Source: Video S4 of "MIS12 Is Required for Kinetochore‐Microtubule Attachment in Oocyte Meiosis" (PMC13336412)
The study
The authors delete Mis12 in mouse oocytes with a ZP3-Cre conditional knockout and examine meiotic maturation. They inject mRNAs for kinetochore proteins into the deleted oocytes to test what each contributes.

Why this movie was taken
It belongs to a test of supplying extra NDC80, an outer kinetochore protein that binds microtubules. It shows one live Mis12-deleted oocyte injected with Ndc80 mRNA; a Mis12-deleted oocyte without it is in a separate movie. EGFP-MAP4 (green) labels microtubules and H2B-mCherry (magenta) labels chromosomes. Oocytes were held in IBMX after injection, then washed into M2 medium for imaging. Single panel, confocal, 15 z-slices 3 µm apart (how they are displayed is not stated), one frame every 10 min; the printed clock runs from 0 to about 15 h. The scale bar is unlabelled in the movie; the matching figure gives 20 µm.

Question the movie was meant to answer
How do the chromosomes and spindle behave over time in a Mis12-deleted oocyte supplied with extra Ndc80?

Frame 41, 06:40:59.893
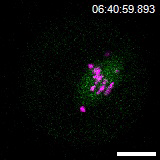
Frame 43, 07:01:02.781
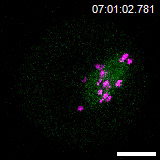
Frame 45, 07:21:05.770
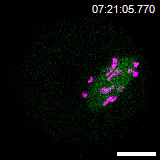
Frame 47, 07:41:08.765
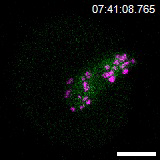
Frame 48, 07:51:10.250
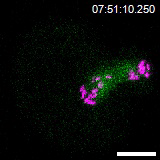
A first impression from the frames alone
Early anaphase I with chromosomes still off the belt. Seen: bodies sit at or beyond both spindle ends at 7 h 01 to 7 h 21 min, yet by 7 h 41 min the chromosomes form two groups and a polar body follows. The notes put the control's anaphase about 3 h later and the uninjected Mis12-deleted oocytes' at a similar early time. Inference: unaligned bivalents did not sustain a checkpoint signal, and extra NDC80 did not restore it even where alignment improved. Alignment and checkpoint delay may therefore need different parts of the outer kinetochore; loss of KNL1 is one candidate cause.

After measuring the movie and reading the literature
Egg cell divides before its chromosomes line up
One mouse egg cell lacking MIS12 and given extra NDC80 separated its chromosomes about three hours before one normal egg cell, after several had been sitting at the spindle ends, which matches what the paper already reports for MIS12-deleted egg cells and explains by a failed safety checkpoint.

The tests that would settle the mechanism come first, because they are missing: no checkpoint protein, securin or cyclin B was measured in any Ndc80-supplied oocyte in the text read, and a movie cannot supply it. What can be tested is position and timing.

In this one Mis12-deleted oocyte given Ndc80, a chromosome body lies 3-5.5 µm beyond one spindle end from 06:41 to 07:01, whichever green threshold sets the end. A cluster of roughly three bivalents sits near the other end. By 07:41 the midzone is empty and a polar body follows. The reader's observation is real, with one narrowing: the far body is at the end, not beyond it, by 07:11-07:21, and chromatin near the ends falls to 8% at 07:31, perhaps because homologues had begun to part.

Two of two uninjected deleted oocytes behave alike, dividing at 07:01 and 08:01; the one control divides at 10:31 from a tight plate. Timed from chromatin brightening, the figures are 6.5 h here, 6.0 and 7.0 h in deleted oocytes and 9.5 h in the control, so a late start does not explain the lead. One oocyte per condition cannot give a population effect; the paper's 152 deleted and 138 control oocytes do, without Ndc80.

The inference that unaligned bivalents failed to sustain a checkpoint, with KNL1 loss a candidate, agrees with the paper: MAD2, BubR1 and BUB3 are reduced, nocodazole is overridden and KNL1 is absent. It also says KNL1 loss spares attachment, as data not shown. Extending this to Ndc80-supplied oocytes is inference.

The claim that alignment improved while the checkpoint did not is unsupported. Spread at frames 36-40 was lower than in both deleted oocytes (median 4.0 against 5.3 and 5.7 µm), but rose to 8.1 µm before anaphase as the projected spindle lengthened, so tilt may have made the dip. The paper measured no improvement. Two MIS12-fusion rescues aligned better and divided 8.0 h after brightening, between deleted and control; both carry MIS12, so they do not separate the two functions.

The nearest outside result opened is Spc24 knockdown, with misalignment, MAD2 loss and early polar bodies. Figure images could not be opened. The finding is ordinary for outer-kinetochore loss and explained in its source; only timing in the Ndc80 group is unreported.

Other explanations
(a) NDC80 improved alignment but not the checkpoint, so the two separate (about 8%). For: median axial SD at frames 36-40 is 4.0 µm against 5.3 and 5.7 in 2 of 2 deleted oocytes. Against: it is 8.1 over the last six frames, as bad as Movie 2 and worse than Movie 3; projected spindle length grows from 24.8 (40) to 32.8 µm (45), so tilt or focus may have hidden polar bodies; the paper's quantification finds no improvement. A z-stack is needed and is not available.
(b) Normal tolerance of a few misaligned bivalents as the main cause (about 10%). For: a check abstract; a body is off the plate before anaphase in Movie 9. Against: does not explain the acceleration or the nocodazole override.
(c) NDC80 overexpression speeds anaphase (about 3%). Against: 2 of 2 uninjected deleted oocytes are about as early; but there is no control given Ndc80.
(d) Staging offset (about 2%). Against: the 3 h gap persists after aligning on chromatin brightening; GVBD rate reported normal.
(e) Homologues were already separating at 07:21-07:31 (about 30%; compatible with the main explanation). For: the belt splits in frame 45 and end chromatin falls. It makes anaphase up to 20 min earlier.
Rivals overlap and need not sum to one.

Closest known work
Nearest opened: PMC13336412 (source): same oocytes, same phenotype, same KNL1/SAC explanation. What is left as new is only one anaphase time for an Ndc80-supplied oocyte, visible in its own Video S4.
Nearest outside: PMC5342138, Spc24 knockdown in mouse oocytes (passages opened): same misalignment, MAD2 loss and early polar body (about 9 versus 11 h); differs in that Bub3 stayed on kinetochores and a different complex is lost.
PMC12056248, AURKA/HEC1 (passages opened): HEC1-S69A lowers MAD2 by 20%; it cites premature anaphase with a 9A mutant in HEC1-KO oocytes. MIS12 is present there.
PMC3898714 and PMC2765619: search abstracts only, not opened.

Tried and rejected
Start-time offset: rejected.
Spindle-end threshold as the source of 'beyond the end': holds at frames 41-43 for thresholds of 20-50%; frame 44 is marginal and 45 fails.
Alignment gain from NDC80: a dip was measured, not sustained, confounded by tilt, against the paper's quantification.
Counting all 20 bivalents: failed, bodies merge.
Unequal segregation: shares go from 66:34 to 47:53 in one frame, so not interpretable.
Rescue movies as a separability test: 2 of 2 align better and divide later than deleted, but both carry MIS12, n = 1 each.

